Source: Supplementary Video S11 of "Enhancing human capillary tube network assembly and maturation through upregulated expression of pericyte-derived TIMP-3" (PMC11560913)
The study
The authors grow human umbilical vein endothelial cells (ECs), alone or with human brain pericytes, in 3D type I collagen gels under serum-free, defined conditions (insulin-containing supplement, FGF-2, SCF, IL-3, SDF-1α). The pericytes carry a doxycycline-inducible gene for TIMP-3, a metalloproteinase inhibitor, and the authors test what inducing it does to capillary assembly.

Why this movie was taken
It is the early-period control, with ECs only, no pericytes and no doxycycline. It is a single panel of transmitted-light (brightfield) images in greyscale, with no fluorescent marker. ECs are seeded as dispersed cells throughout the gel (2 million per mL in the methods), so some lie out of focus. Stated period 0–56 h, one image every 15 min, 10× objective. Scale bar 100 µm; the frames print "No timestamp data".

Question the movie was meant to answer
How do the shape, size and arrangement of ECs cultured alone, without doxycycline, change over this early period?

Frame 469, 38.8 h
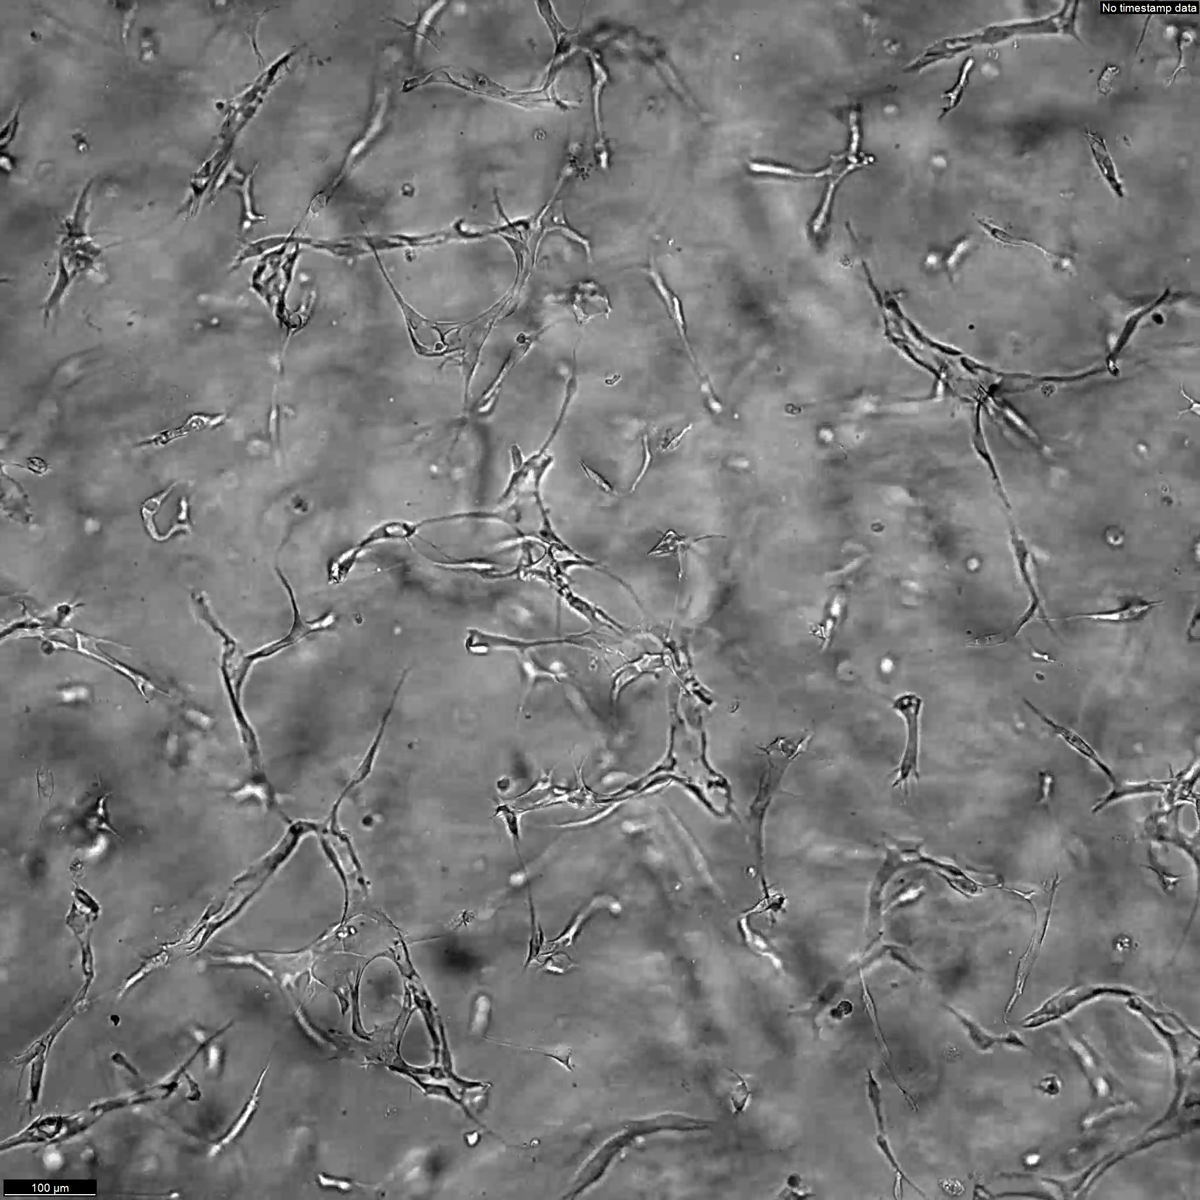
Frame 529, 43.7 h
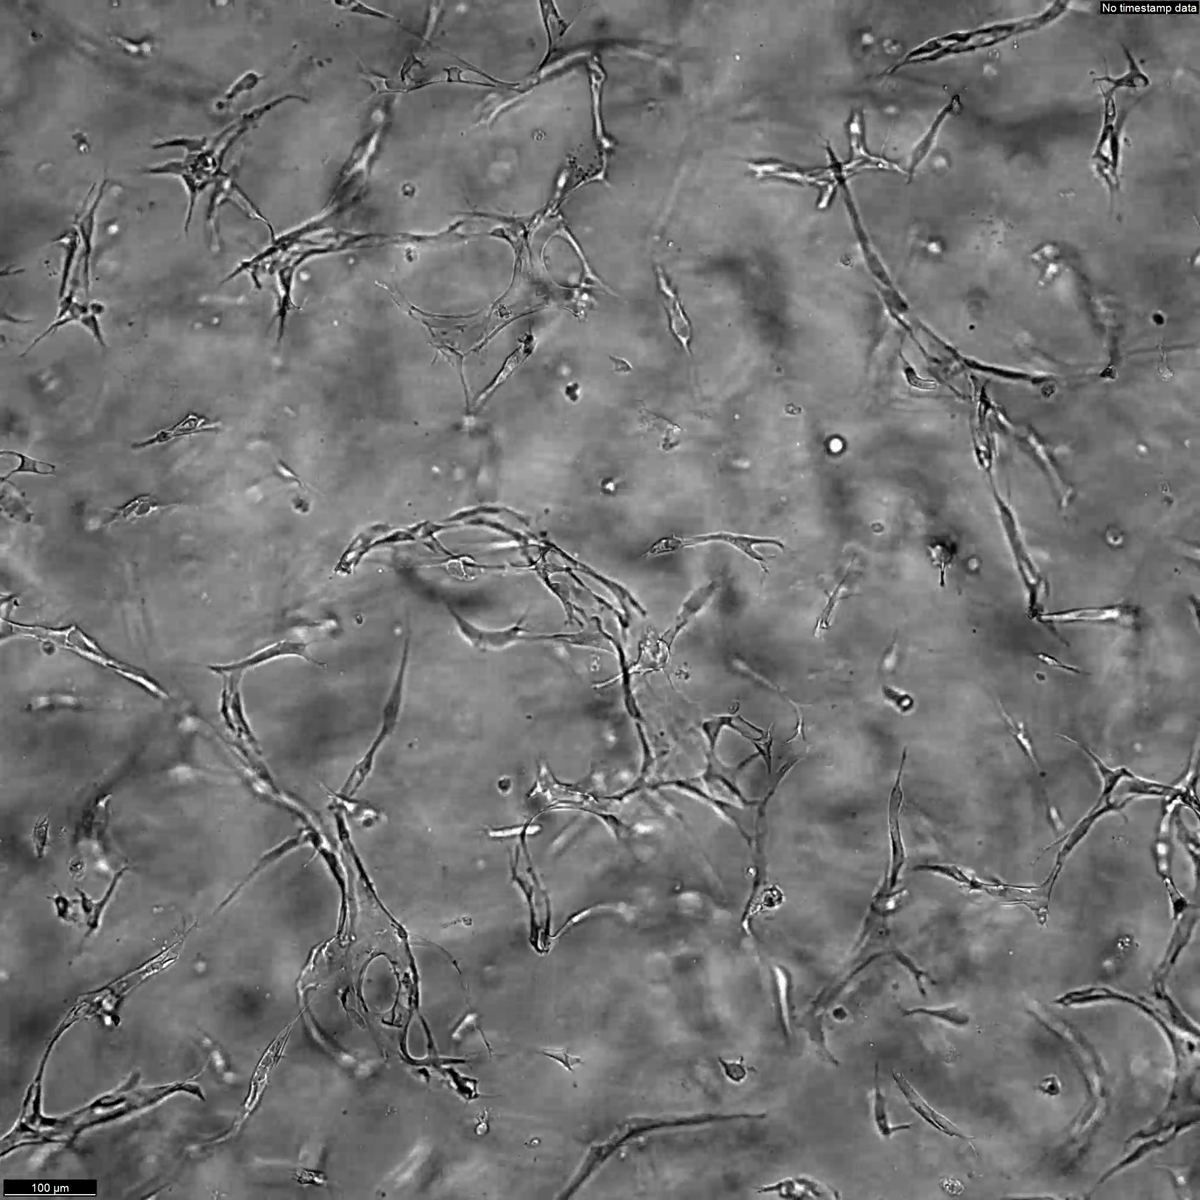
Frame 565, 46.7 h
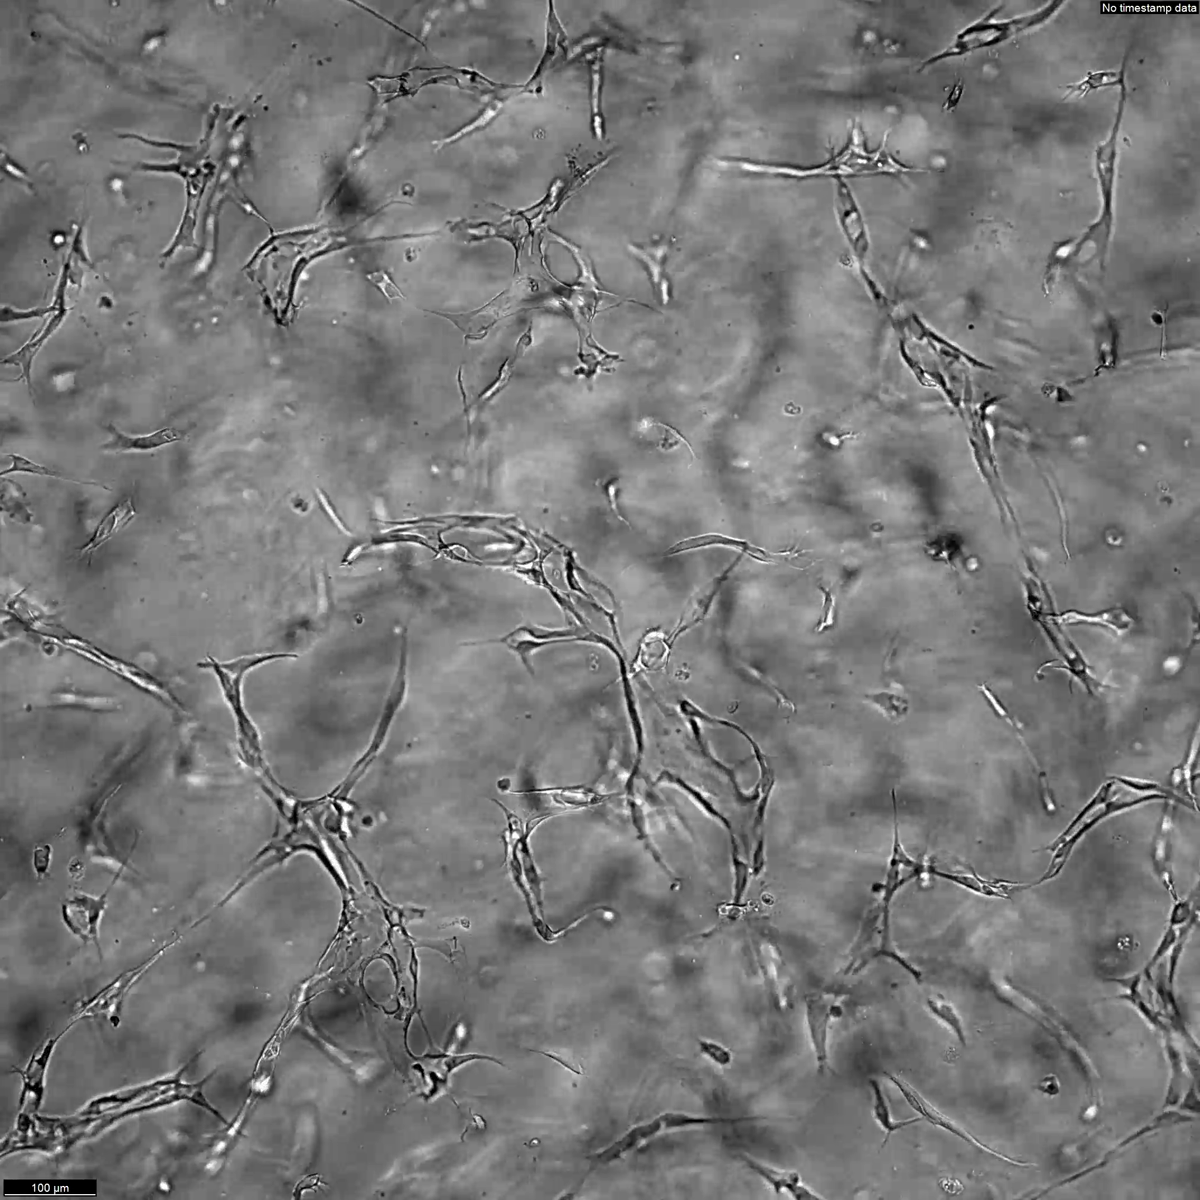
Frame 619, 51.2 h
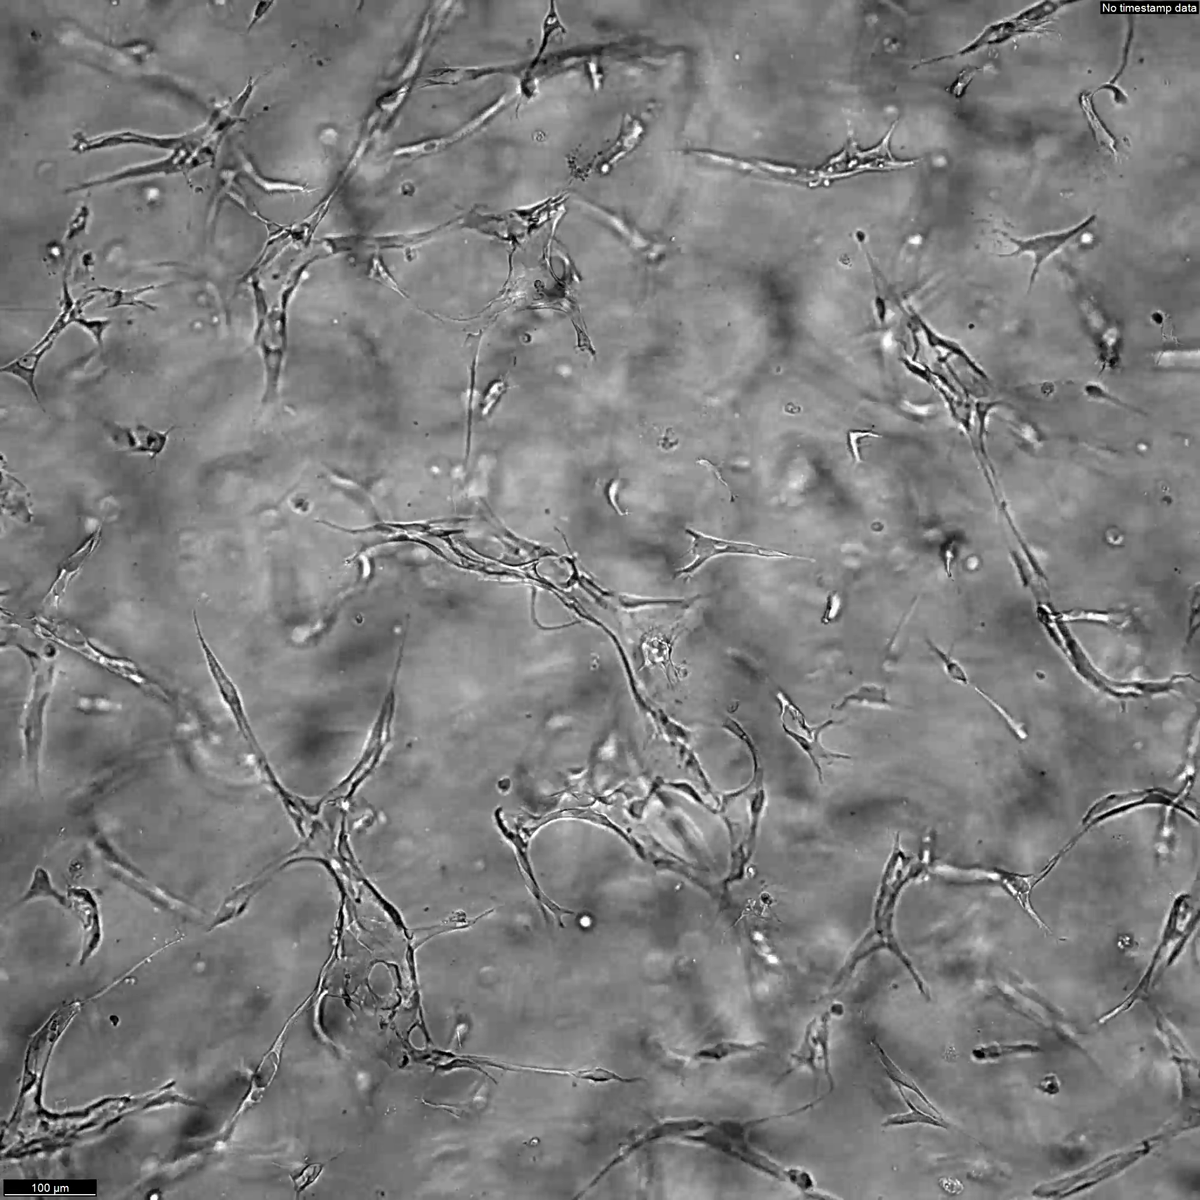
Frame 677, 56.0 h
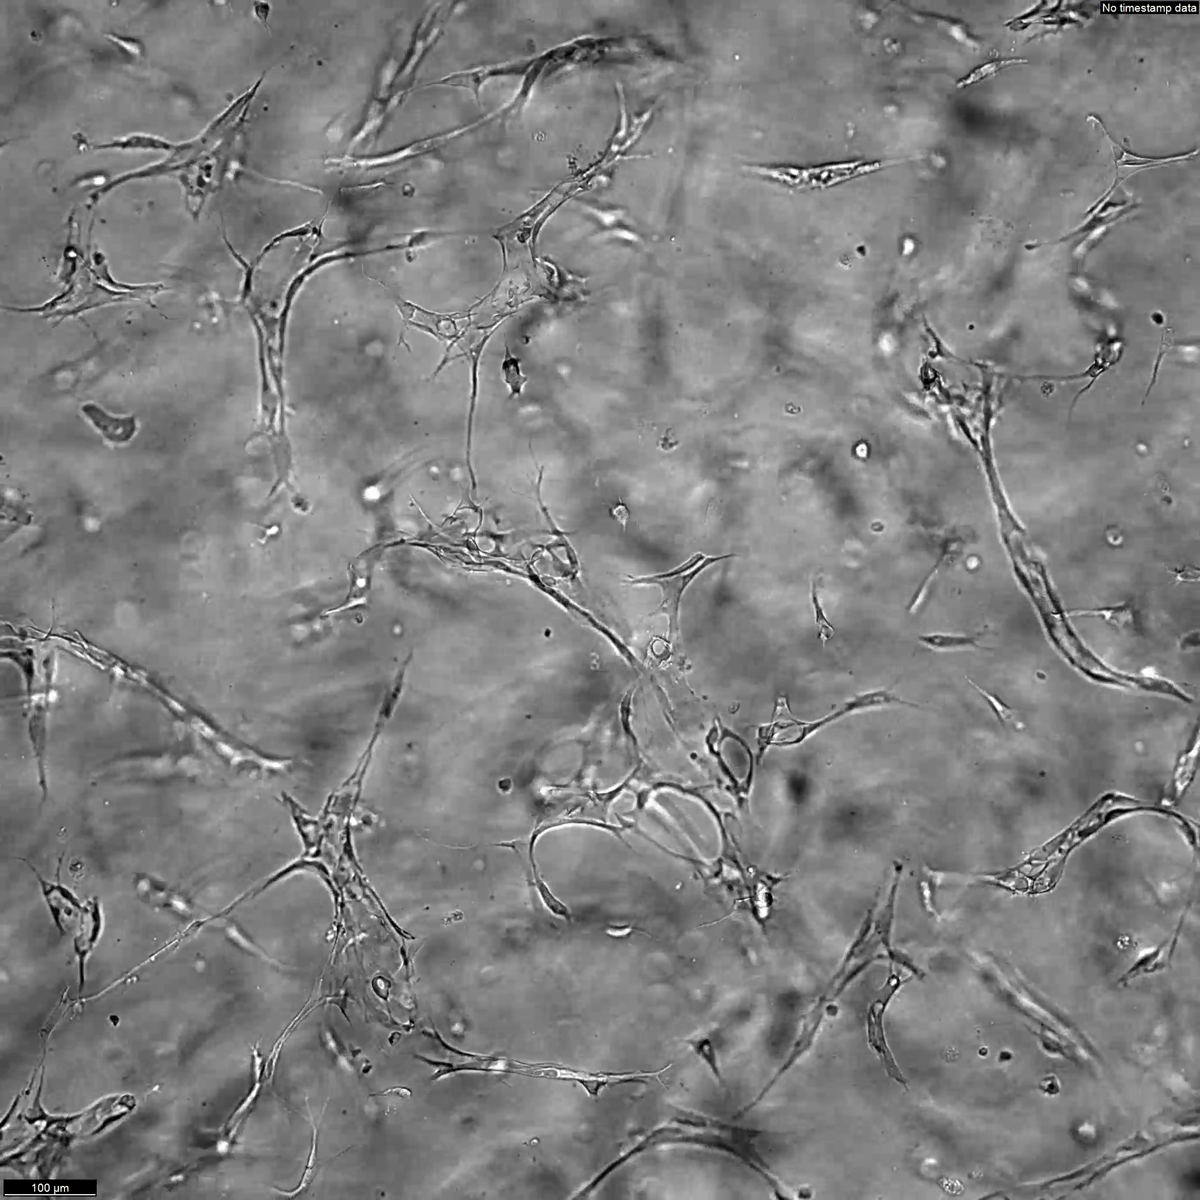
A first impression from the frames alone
One cord junction opens and closes repeatedly at almost the same place. Seen: the chain and the right-hand arch are joined at 46.7 h, separated by a small gap at 48.0 h, and rejoined by 49.5 h. My notes record another parting at about 53.6 h and a broader contact by 56 h. The earlier break and repair of the central column (41.3-42.9 h) is a second site that behaves this way. Known: in similar collagen cultures MT1-MMP leaves tunnels that cells reuse. Inference: the path, not the junction, may be the durable structure, stored as a tunnel, aligned fibrils or deposited basement membrane. If so, frequent breakage need not mean failed assembly. Simple proximity of two persistent tips is the main alternative.

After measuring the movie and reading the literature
Vessel-cell contact flickers; lasting path memory not shown
Two cords of blood-vessel cells in a collagen gel thin to a thread, part for about half an hour and touch again; cells across the movie show a weak, fading tendency to return to recent contacts and paths, which does not show that the path is a lasting structure.

The tests that would decide the mechanism, imaging the collagen or blocking MMPs just after a break, cannot be run on this movie. One test I could run came out partly against my own reading, as given below.

The two cords at lower right belong to a network still being assembled by motile endothelial cells. They share a broad contact from about 43.75 h. At 46-46.25 h the end of the arch pulls back, but a thin thread bridges the cords until 47.75 h. Only the images at 48.0 and 48.25 h lack a clear link; the gap is 10-15 um and contact is back at 48.5 h. The second parting, near 54 h, is doubtful, with a faint fringe and partial defocus. So one of two claimed openings is clear.

Of the two claimed sites, one rejoins near the same place. The central column breaks near 41 h and is replaced by a different cord about 55 um to the side. On the chain's other end, the contact with the Y-shaped cell parts at about 52 h and is not seen to rejoin in the last 4 h.

Across the field, contact history matters briefly. Breaks open for at least two images rejoined within 4 h in 176 of 242 cases, against 118 of 270 never-joined tip pairs; allowing for gap size the odds ratio is 1.95, and 1.91 in the doxycycline EC-only movie. This speaks against gap size alone. Once a break had lasted 45 min, the figures were 59 of 114 against 90 of 204, with a stratified odds ratio of 0.97, and 1.38 in the other movie, neither significant. The mask also calls this site open while its thread is still visible, so surviving threads can account for some of the early excess.

Vacated space was refilled 1.2-1.9 times as often as neighbouring unused space after 1.5 h in both EC-only movies; the controls behaved as they should. But at 15-30 px only about 5% was refilled within 4 h, and the bias weakened after longer vacancy. Tunnels would give this sign, and so would oscillating tips and focus drift.

The best reading is two persistent tips that stay linked or within reach. That the path is a durable structure is not supported, though a modest matrix effect is not excluded. The source paper reports no such dynamics in the text and figures I saw, and says these cells alone lay down no basement membrane. Guidance tunnels that endothelial cells can migrate in are already described. What is left as new is a set of counts, not a mechanism.

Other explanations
1. Matrix path memory (MT1-MMP tunnel or aligned fibrils), about 20% as the main cause at this junction. The decisive tests (collagen reflection or cleaved-collagen stain; MMP inhibitor just after a break) cannot be run on this movie.
FOR: the excess rejoining of brief breaks. Vacated pixels are refilled more than nearby never-occupied pixels at matched distance from cells: after 1.5 h, ratios 1.22, 1.40, 1.63, 1.93 (main) and 1.19, 1.44, 1.63, 1.73 (Video12) for 2-8, 8-15, 15-30, 30-60 px, all tile-bootstrap intervals above 1. Mirrored-past control 0.89-1.06; implanted 30% reuse 2.4-32. After 4 h, 3 of 4 bins in each movie still have an interval at or above 1.
AGAINST: absolute refilling is low (main, 15-30 px: 5.1% vs 3.2% within 4 h); point estimates fall after 4 h to 1.15, 1.25, 1.28, 1.65 (main) and 1.09, 1.22, 1.33, 1.58 (Video12); rejoining excess not significant after 45 min; the central column was replaced by a different route and the left contact was not restored. Oscillating tips, threads, local crowding and cells drifting in focus give the same sign.

2. Deposited basement membrane, under 3%: the source states EC-only cultures do not deposit it under these conditions.

3. Focus or thread contrast: about 10% for the first opening (both tips fairly sharp); about 35% for the second.

4. Durable breakage with independent regrowth: excluded at the main junction by the short gap; it is what the central column shows.

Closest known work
Nearest opened: PMC9441561 (keyword passages), a review of this type of culture. Same: MT1-MMP-made vascular guidance tunnels, within which ECs and tube networks can migrate and remodel without MT1-MMP (citing Stratman et al. 2009b). Differs: the passages read give no rate of contacts breaking and rejoining. Left as new here: only the counts of rejoining by gap and time open, and the weak return bias, without a mechanism.
Stratman 2009 primary paper: tried under an id recalled from memory, not in the open collection, not read.
PMC4673462 (keyword passages opened): live EC networks with fibroblasts, sprouts regress on VEGFR2 inhibition; no reconnection passage found.
PMC3655287 (search abstract only): disconnected vascular islands and network regrowth in rat mesentery.
PMC8484481 (search abstract only): collagen fibres guide capillary regrowth in zebrafish fin.

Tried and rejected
- Ridge-path gap series: clear for 48.0-48.25 h, weak for 53.5-54.25 h, and also fires on out-of-focus chain (x about 990), so it was read beside the images.
- First pixel-reuse test without local matching gave ratios up to 4.6; replaced by the local, larger-object version with controls.
- First tip-pair test counted one-image flicker (main 0.85 vs 0.65 at 10-16 px). Replaced by the 45-min rule, which leaves out brief breaks like the finding's own; so the two-image rule was added and came out against a pure gap-size explanation.
- The unstratified Video12 p=0.003 under the 45-min rule mixes gap sizes; stratified p=0.20.
- The tip-pair list of a check does not log the left-junction break at 52 h; that comes from the images.
- A three-movie script returned nothing; Video13 has only the pixel test, ratios 1.13, 1.29, 1.45, 3.06, without intervals, the last on few pixels.
- Not done: contact-point accuracy against never-joined pairs; independent hand scoring of breaks.

